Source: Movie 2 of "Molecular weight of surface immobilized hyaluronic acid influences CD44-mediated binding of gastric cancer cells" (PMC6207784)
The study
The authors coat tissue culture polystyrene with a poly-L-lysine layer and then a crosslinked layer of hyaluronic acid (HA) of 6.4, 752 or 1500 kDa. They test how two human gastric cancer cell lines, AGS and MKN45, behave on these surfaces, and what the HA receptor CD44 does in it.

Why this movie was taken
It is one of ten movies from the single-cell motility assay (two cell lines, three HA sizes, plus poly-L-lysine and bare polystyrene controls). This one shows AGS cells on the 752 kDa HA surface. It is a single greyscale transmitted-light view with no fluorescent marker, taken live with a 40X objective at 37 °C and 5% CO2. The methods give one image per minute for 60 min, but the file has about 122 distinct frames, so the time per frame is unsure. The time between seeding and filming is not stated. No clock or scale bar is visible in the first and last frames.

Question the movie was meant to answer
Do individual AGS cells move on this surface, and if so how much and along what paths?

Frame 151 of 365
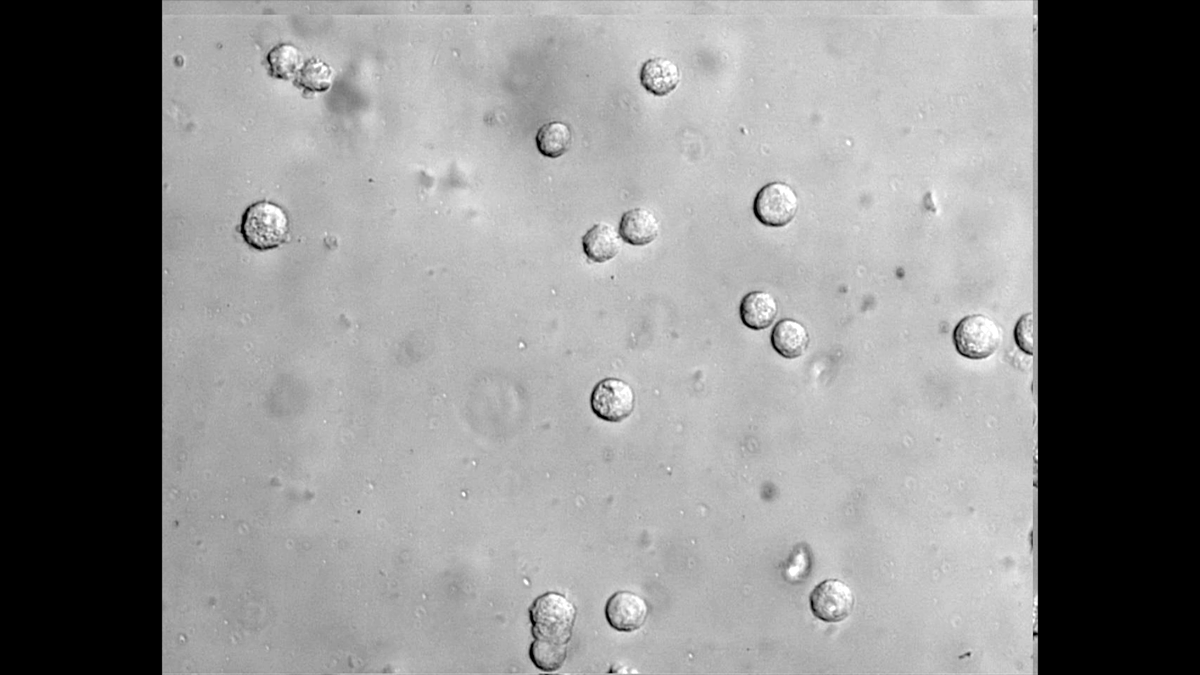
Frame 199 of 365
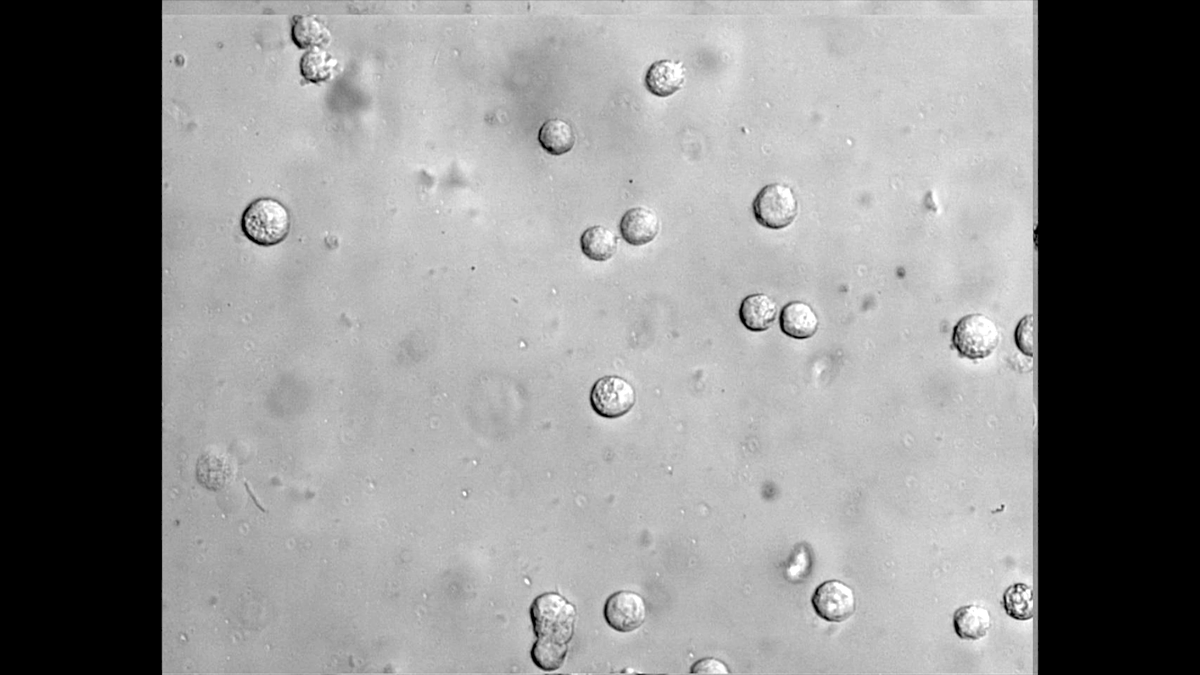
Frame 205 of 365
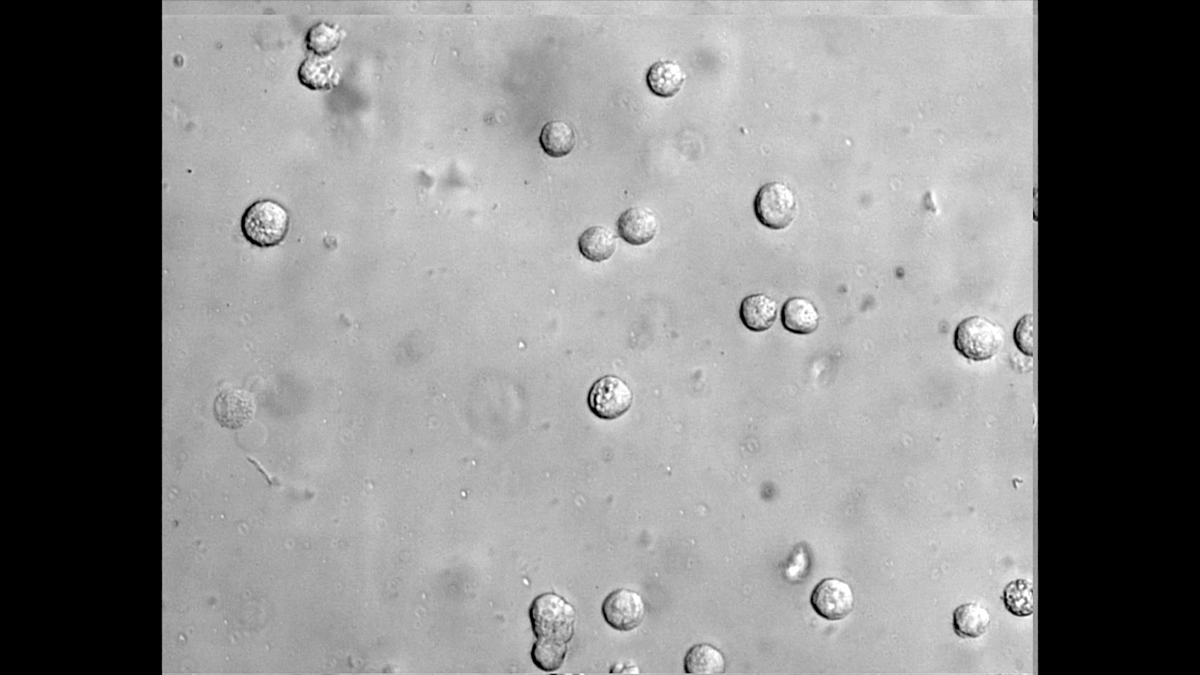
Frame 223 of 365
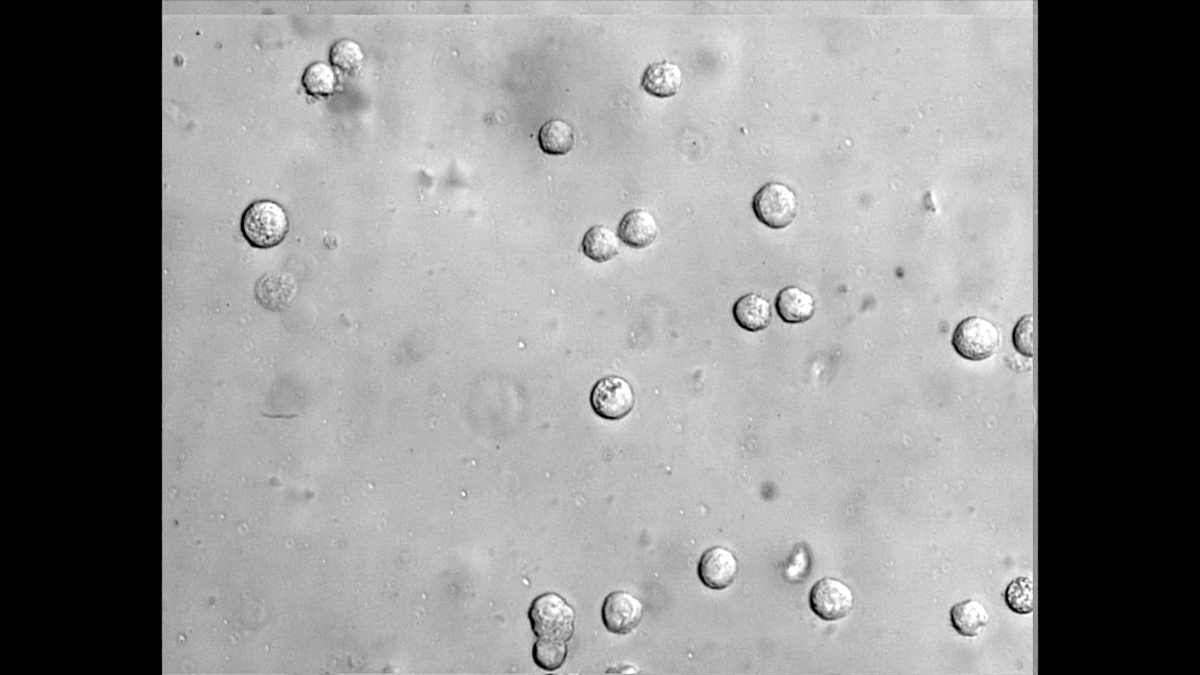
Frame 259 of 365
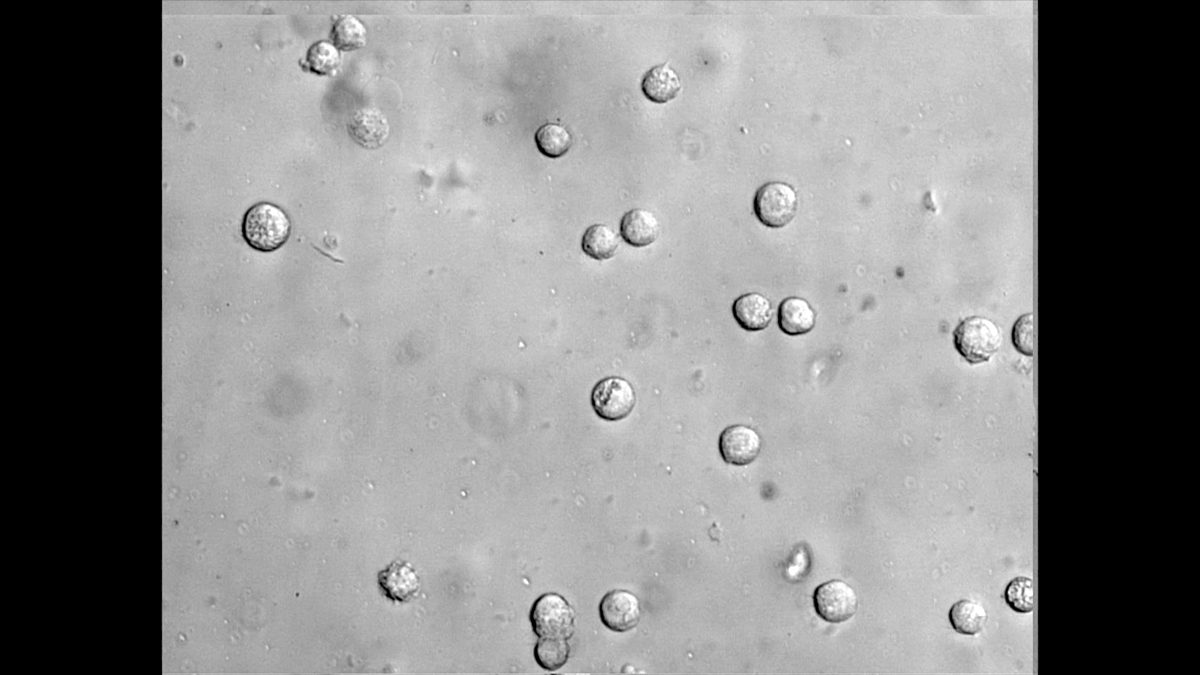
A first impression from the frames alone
A stopped cell becomes a capture site that collects drifting cells one after another. Frames: one arrival stops alone, a second stops beside it, a third joins and swings from its lower to its upper side, and a large fourth cell slows as it nears the group. Partners pivot at nearly constant spacing while free cells pass. Inference: cell-cell bonds hold more firmly than these arrivals' surface bonds, so clusters could nucleate by flow capture instead of migration. That would change how single-cell motility on HA is read.

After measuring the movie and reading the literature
Drifting cells sometimes stick to stopped cells
Cancer cells carried by a slow drift bumped into cells that had already stopped, and in 22 of 39 followed collisions across five movies they stayed beside them for at least five minutes, including on a control surface without hyaluronic acid.

What cannot be tested comes first: the set has no inert beads, blocking antibody or controlled flow, so the claim that cell-cell bonds are stronger than surface bonds remains untested. One measurement also went against it: of 16 followed contacts lying mostly downstream of the stopped cell in their first minutes, only 3 held.

The trio itself is real. The file holds 61 images at one per minute, with a background steady to about 1.6 px. Cell B drifts up to stationary cell A, drops from 41 to 1-6 px/min on touching, and then stays 42-45 px from it in all 38 remaining images. Cell C arrives at minute 47 and swings about 130 degrees around A at 42-48 px, ending on the downstream side. The large fourth cell touches only in the last image and does not slow beforehand, so two of three claimed captures are seen.

Drift moves these cells: they share a direction (coherence 0.95, median 36 px/min) and stay round. C is the best case for a bond, since a cell merely blocked should leave once past the widest point, and a sticky patch would not make it travel on an arc. B could simply have settled beside A. C's bursts leave room for some floor attachment.

Across the five movies that could be tracked, 22 of 39 followed contacts lasted five minutes: main 2 of 3, AGS on PLL 17 of 31, 1.5 MDa 1 of 1, MKN45 on 752 kDa 2 of 3, 6.4 kDa 0 of 1. Only 7 of 39 both held and swung downstream, and 22 more contacts were lost to tracking. The PLL movie dominates the count and has no HA, so nothing here is HA-specific. Stops were more frequent in contact in main, PLL and MKN45, but not demonstrably in 1.5 MDa or 6.4 kDa. In the 1.5 MDa movie motion was not coherent (0.37), so common drift is not claimed there. On TCPS, seen by eye only, a doublet docked and later left.

Figures 6 and S5, which show this assay, were opened. They treat displacement as individual migration, and several S5 panels have parallel tracks. The passages read mention contact-dependent clusters for MKN45 only. AGS show no visible E-cadherin (PMC2362351), so another bond would be needed. The nearest opened paper, PMC12881594, reports HA-CD44 clustering of suspended breast tumour cells. What is left is a modest description of collision and partial capture in AGS, and a caution that displacement here includes drift.

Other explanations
(1) Steric blocking followed by the cell's own floor attachment. For: D only just touches; 17 of 39 contacts do not last; cells stop without contact (3 stop-frames in the main movie, 64 on PLL); B hardly crossed to the downstream side. Against: C's arc and nine minutes downstream. About 25% for the trio.
(2) Sticky patch or stagnation point. For: A stopped there first and alone; B, C and D share a lane (x about 700-755). Against: C and B move around A at constant distance instead of resting at one place; no inert particle tests it. About 8%.
(3) Active crawling. Against: round cells moving up to 58 px/min in the shared drift direction. About 2%.
(4) Tracking or splice artefact: spacing checked by eye, cadence regular. About 1%.
The HA-specific reading is not supported, because contacts also hold on PLL (17 of 31).

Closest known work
Nearest opened: PMC12881594 (passages): HA-CD44 drives adherens-junction-independent clustering of breast tumour cells in suspension, contact starting through protrusions. Same: clusters without adherens junctions; differs: agitated suspension, molecule identified; here drift along a floor onto stopped cells, molecule unknown.
PMC2362351 (opened, passages): AGS have very low E-cadherin and no membrane stain, yet grow as coherent monolayers. No surface capture.
PMC6207784 (source, passages): MKN45 clusters at 72 h; no drift capture.
PMC7400106 (abstract only): in bacterial flow-cell assays incoming cells may interact with already adhered ones.
PMC8358026 (abstract only): ICAM1 homotypic clustering.
Leukocyte secondary capture under flow is the closest idea from memory; search brought up no paper on it, so it is only a lead.
Left as new: only the description of it in AGS in this motility assay, on HA and PLL.

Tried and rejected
Hough circles and a LoG detector gave jumpy centres in contacts; replaced by local-contrast segmentation and watershed, checked by eye. Segmentation failed on TCPS, so it was viewed only.
Stop test, contact against no contact: main 5/13 vs 3/37 (p=0.02); PLL 30/110 vs 64/468 (p=0.0009); MKN45 752 kDa 7/9 vs 14/44 (p=0.02); 1.5 MDa 2/9 vs 73/659 (p=0.27, no support); 6.4 kDa 1/5 vs 8/30 (p=1, no support). Frames within a track are not independent, so p values are optimistic, and dense clusters merge and lose tracks.
Downstream-side contacts held 3 of 16, against the bond reading.
Drift was not coherent in the 1.5 MDa movie (0.37), so the common-drift account is shown for main, PLL, 6.4 kDa and MKN45 752 kDa only (0.87-0.95).
Not possible: beads, blocking, set flow. Four of nine other movies were not opened (limit of five).

